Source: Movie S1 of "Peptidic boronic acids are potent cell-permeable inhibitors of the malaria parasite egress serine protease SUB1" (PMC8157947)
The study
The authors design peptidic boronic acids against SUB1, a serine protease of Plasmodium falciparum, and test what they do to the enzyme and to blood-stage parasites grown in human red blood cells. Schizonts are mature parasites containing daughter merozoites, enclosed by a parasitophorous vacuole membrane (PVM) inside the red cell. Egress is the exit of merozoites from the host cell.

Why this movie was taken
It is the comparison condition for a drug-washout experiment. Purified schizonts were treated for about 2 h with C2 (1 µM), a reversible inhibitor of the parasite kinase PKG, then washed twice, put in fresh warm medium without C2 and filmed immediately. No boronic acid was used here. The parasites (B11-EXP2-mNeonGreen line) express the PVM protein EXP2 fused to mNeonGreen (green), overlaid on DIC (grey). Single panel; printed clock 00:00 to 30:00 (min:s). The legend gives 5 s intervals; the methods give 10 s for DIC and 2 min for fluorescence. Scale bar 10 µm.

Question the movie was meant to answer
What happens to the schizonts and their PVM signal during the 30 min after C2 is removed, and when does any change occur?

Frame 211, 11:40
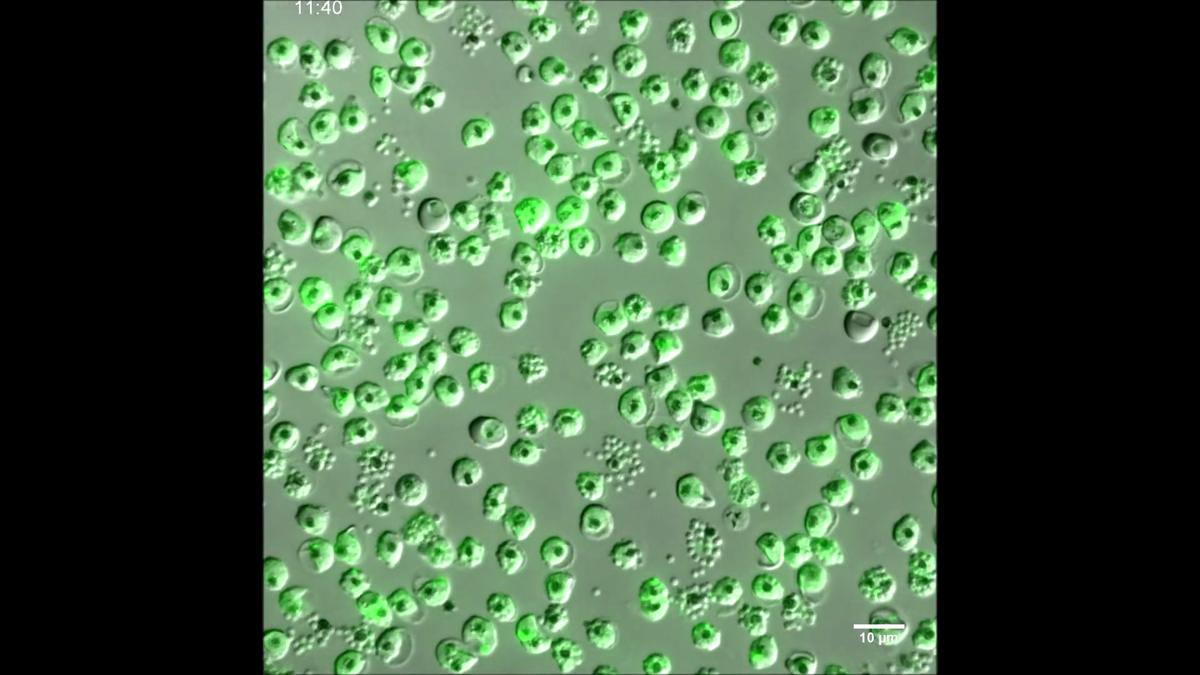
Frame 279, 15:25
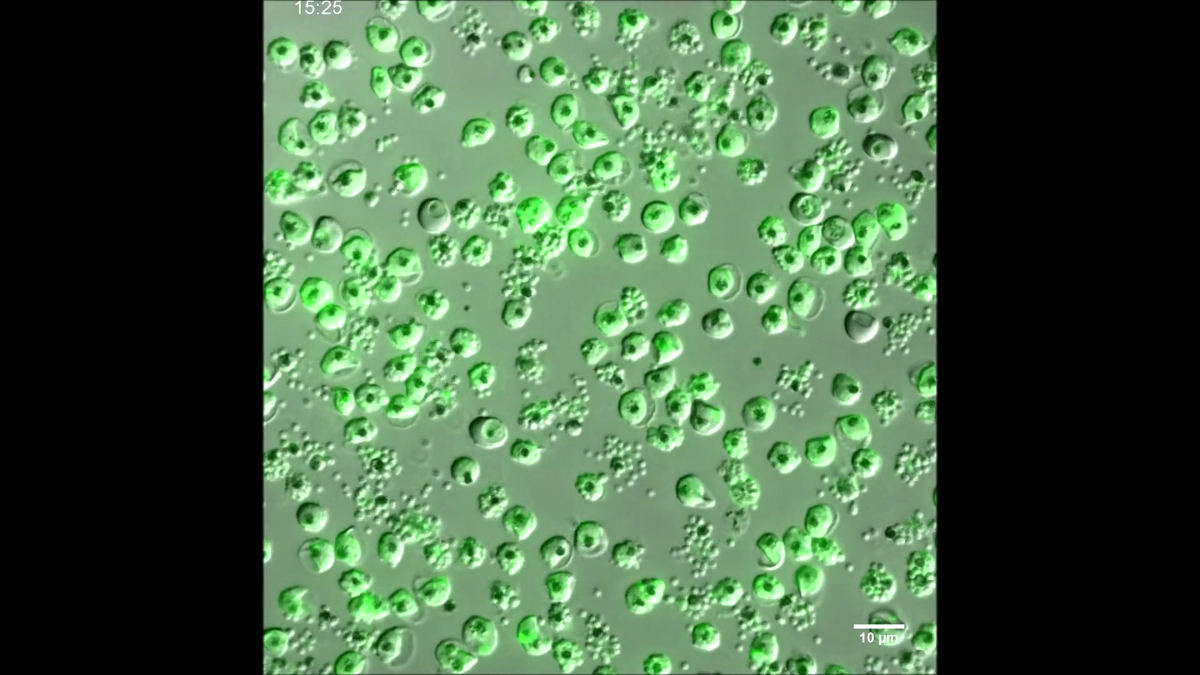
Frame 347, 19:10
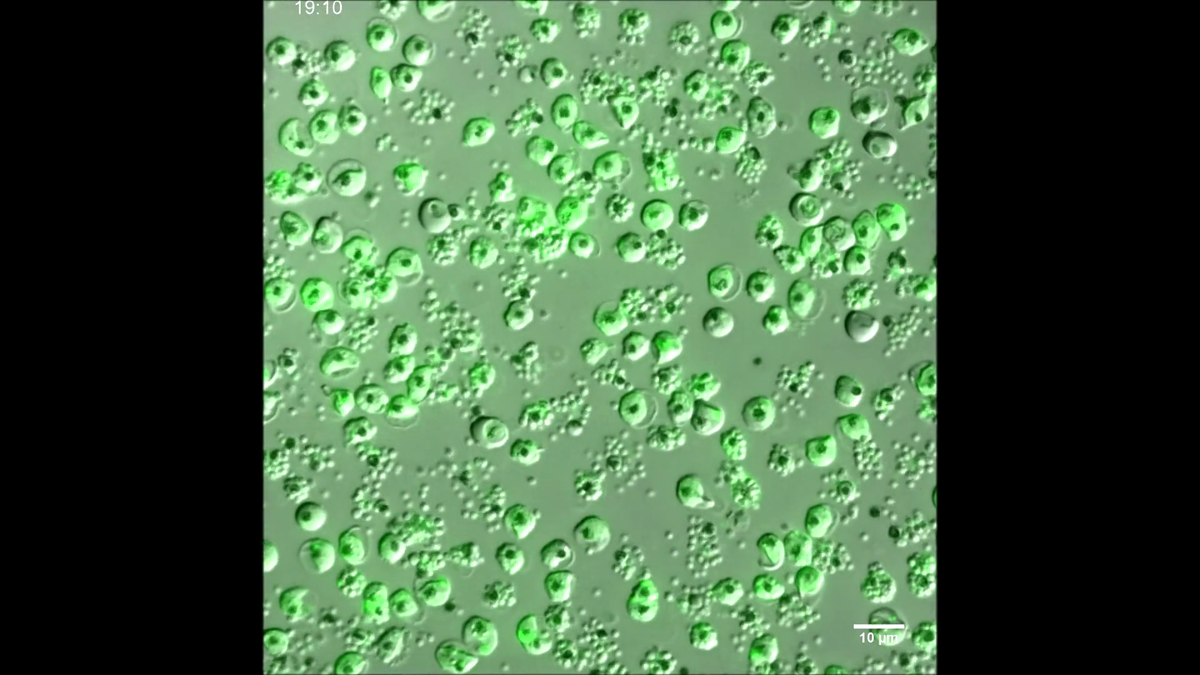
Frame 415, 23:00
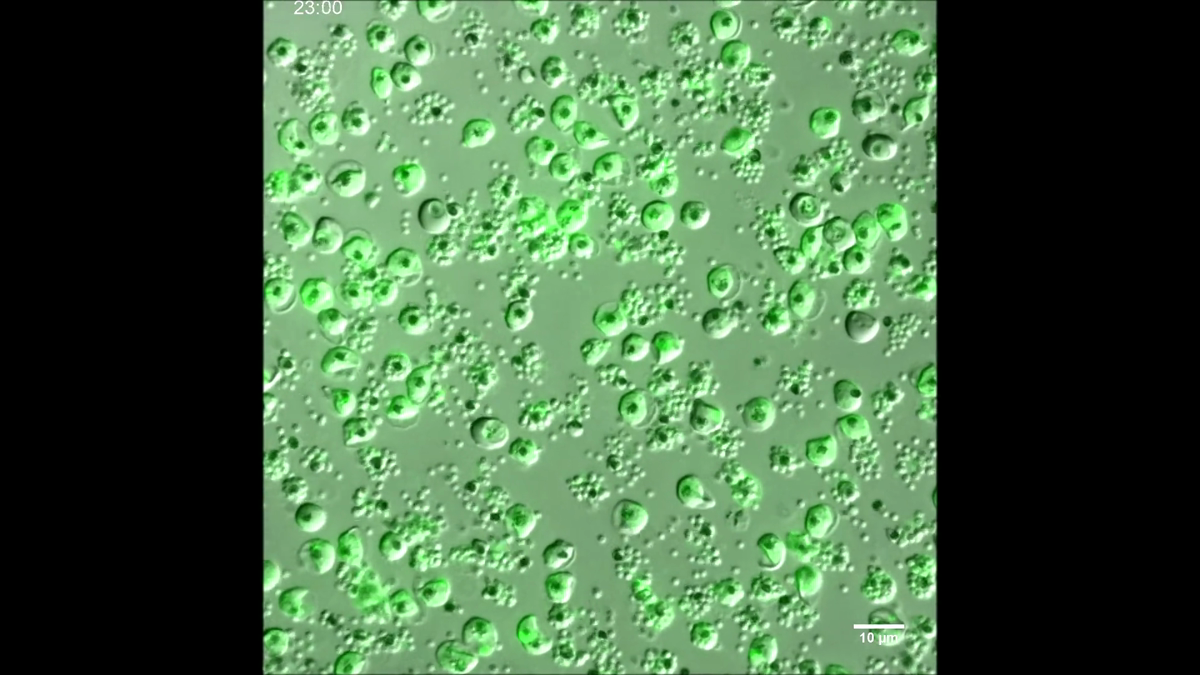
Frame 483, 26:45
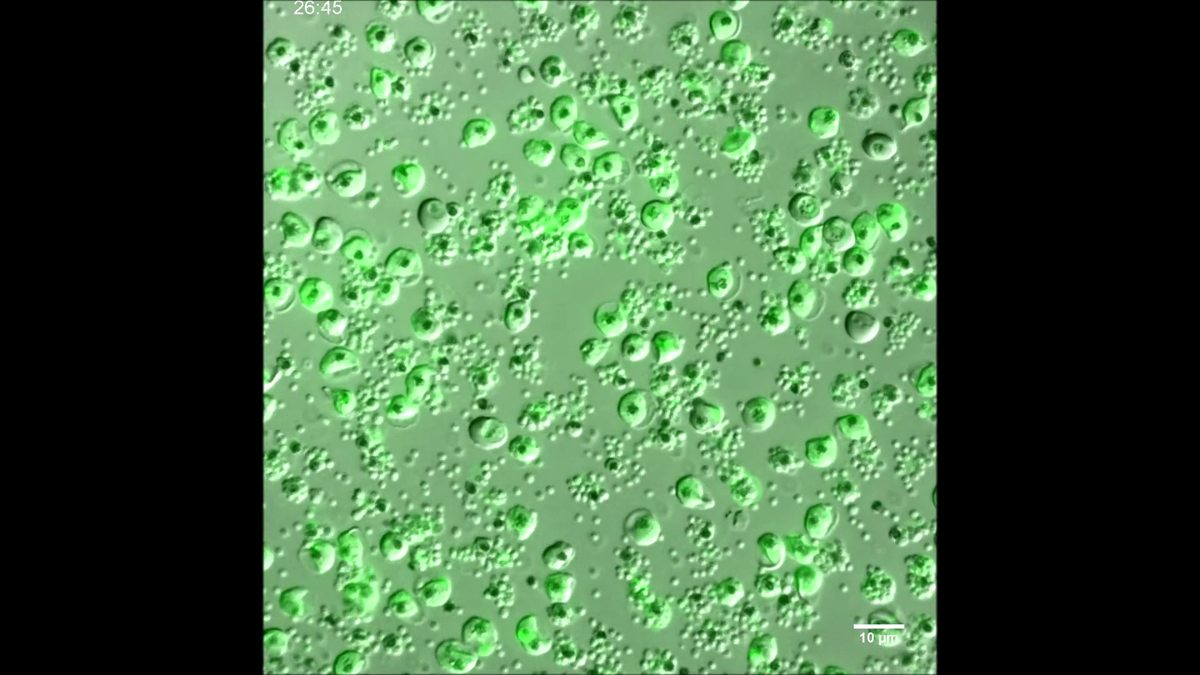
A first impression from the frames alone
A closed schizont appears to lose its EXP2 signal about 14 min before its merozoites separate. Seen: this schizont is clearly labelled at 04:05 and still at about 12:00. It becomes nearly unlabelled between about 12:50 and 13:40, and the contrast of its host crescent darkens. It stays closed and smooth, becomes notched after about 23:00, and turns into a merozoite rosette between 27:25 and 28:15. Note 9 called it simply a weakly labelled late responder, which missed the earlier loss. Most opening cells lose label seconds to minutes before dispersing. Inference: the PVM may have broken or become leaky, losing its label, while the red cell stayed shut. That would make host-cell rupture a separate step that can wait many minutes. It would also explain some weakly labelled cells that later egress. Alternatives are tilt or rotation of the cell, or leakage or quenching of mNeonGreen without PVM rupture.

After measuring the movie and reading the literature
Vacuole signal lost long before some parasites exit
In a minority of infected red cells in one movie, the fluorescent label on the membrane around the malaria parasites drops abruptly while the cell stays closed, and the parasites separate only about 12 to 18 minutes later, whereas in most cells both happen within about a minute.

What could not be tested comes first: with one green marker and merged images, this movie cannot show whether the vacuole membrane (PVM) broke or its label merely dimmed or escaped.

The first reader's observation is real. The schizont holds a steady EXP2 signal until frame 233, falls by half in one frame, and within 25 seconds has lost about 80% in the raw disk, or two thirds when clipped pixels are excluded. The neighbouring schizont hardly changes. The cell does not move or defocus; only its host crescent changes, the boundary sharpening at that moment. It stays closed, becomes distorted, and turns into a rosette at frames 493-499, about 14.5 minutes later.

It is not alone. An automated search found 122 label drops. Checking its 101 'immediate' events by eye cut them to about 78 that truly show separated merozoites within a minute or so. Following the closed cells through the movie gave 12 that lost label and separated 12-18 minutes later, one of them only partly, plus four still closed at the end. None of the 12 opened between 3 and 12 minutes. Cells that drifted away could not be timed, so the gap is provisional. In Movie S2, with SUB1 inhibited, no stationary cell showed such a drop, with similar exposure, though the screen also missed one true case in S1.

The likeliest reading is that the vacuole gives way while the red cell is still shut. That sequence is known. With the same reporter, PMC11731718 illustrates PVM rupture by a rapid EXP2 fall and times release about six minutes later; a washout study with EXP2-mRuby3 finds about seven. The target's wait is long but roughly two standard deviations from that second mean.

Two results pull the other way. The annulus around the dimmed cells did not brighten, and the residual label mostly keeps its pattern, which fits leakage or dimming as well as rupture. And the common lag here, under a minute, is shorter than published, while some merozoites look separate before the label falls. Separation in DIC may therefore not mark red-cell opening.

The source paper uses the marker for PVM integrity and shows stills at 1 and 30 minutes; I found no per-cell timing. The single cell is a known event with an unusually long wait. What is left as possibly new is the split into fast and slow cells, in one field, cause untested.

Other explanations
1) Rotation, tilt or focus: against, shape, pigment and neighbours unchanged across the step; <3%. 2) Bleaching, display scaling or clipping: against, the step is local and holds in unsaturated pixels, while background is steady across it; <3%. Clipping does distort later values on the bright DIC side. 3) Loss of mNeonGreen brightness or leak without PVM rupture (pH, cleavage, poration): not excluded; in-place dimming without a crescent gain fits it as well as or better than simple rupture; ~20%. 4) A sick schizont that lyses and later falls apart: discrete merozoites argue against it, but 809,179 and 865,110 end as compact clumps, the target stays fairly compact, and infectivity is unknown; ~6%.

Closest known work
PMC11731718 (opened) is nearest: same reporter, rapid label fall at PVM rupture, release 369 +/- 27 s (SEM, n=35) later. Same sequence; new here are only the 12-18 min waits beside a majority under 1 min. PMC13183284 (opened): EXP2-mRuby3, PKG-inhibitor washout, PVM rupture to egress 446 +/- 25 s (SEM, n=74; implied SD ~215 s, so 14.5 min is ~2 SD out); it shows a single-site breach, not in-place dimming. PMC10325081 (opened): red-cell poration immediately follows PVM rupture; LCAT-null schizonts have delays between steps. Glushakova 2018 (PMC6368063) and Hale 2017 (PMC5380091): tried, not available, so their distributions are unchecked. PMC3564835: search excerpt only.

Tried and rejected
Went against my reading: (a) about 23 of the 101 automated 'fast' events were not verified openings, so the earlier ratio was too clean; (b) in some fast cells merozoites are already granular before the drop, so the order is not always label first; (c) no crescent gain and an unchanged residual pattern; (d) the fast lag is shorter than the published 6-7 min, so the two scores may not measure the same step; (e) slow cells were not clearly smoother beforehand (granularity 12.0 vs 13.5, overlapping). 747,141 was checked as a further closed-loss cell and rejected: it moves and keeps its label. Lags of 100-160 s (4 events): those viewed were already granular or moving. A permissive detector gave 272 candidates, mostly drifting neighbours. In S2 no drop had DIC correlation above 0.78, against 0.80 or more for the 13 automated slow cells; exposure was similar, 2386 of 2992 stationary windows in S2 and 3391 of 4214 in S1, but 348,113 was also missed by that screen, so S2 sensitivity is imperfect.

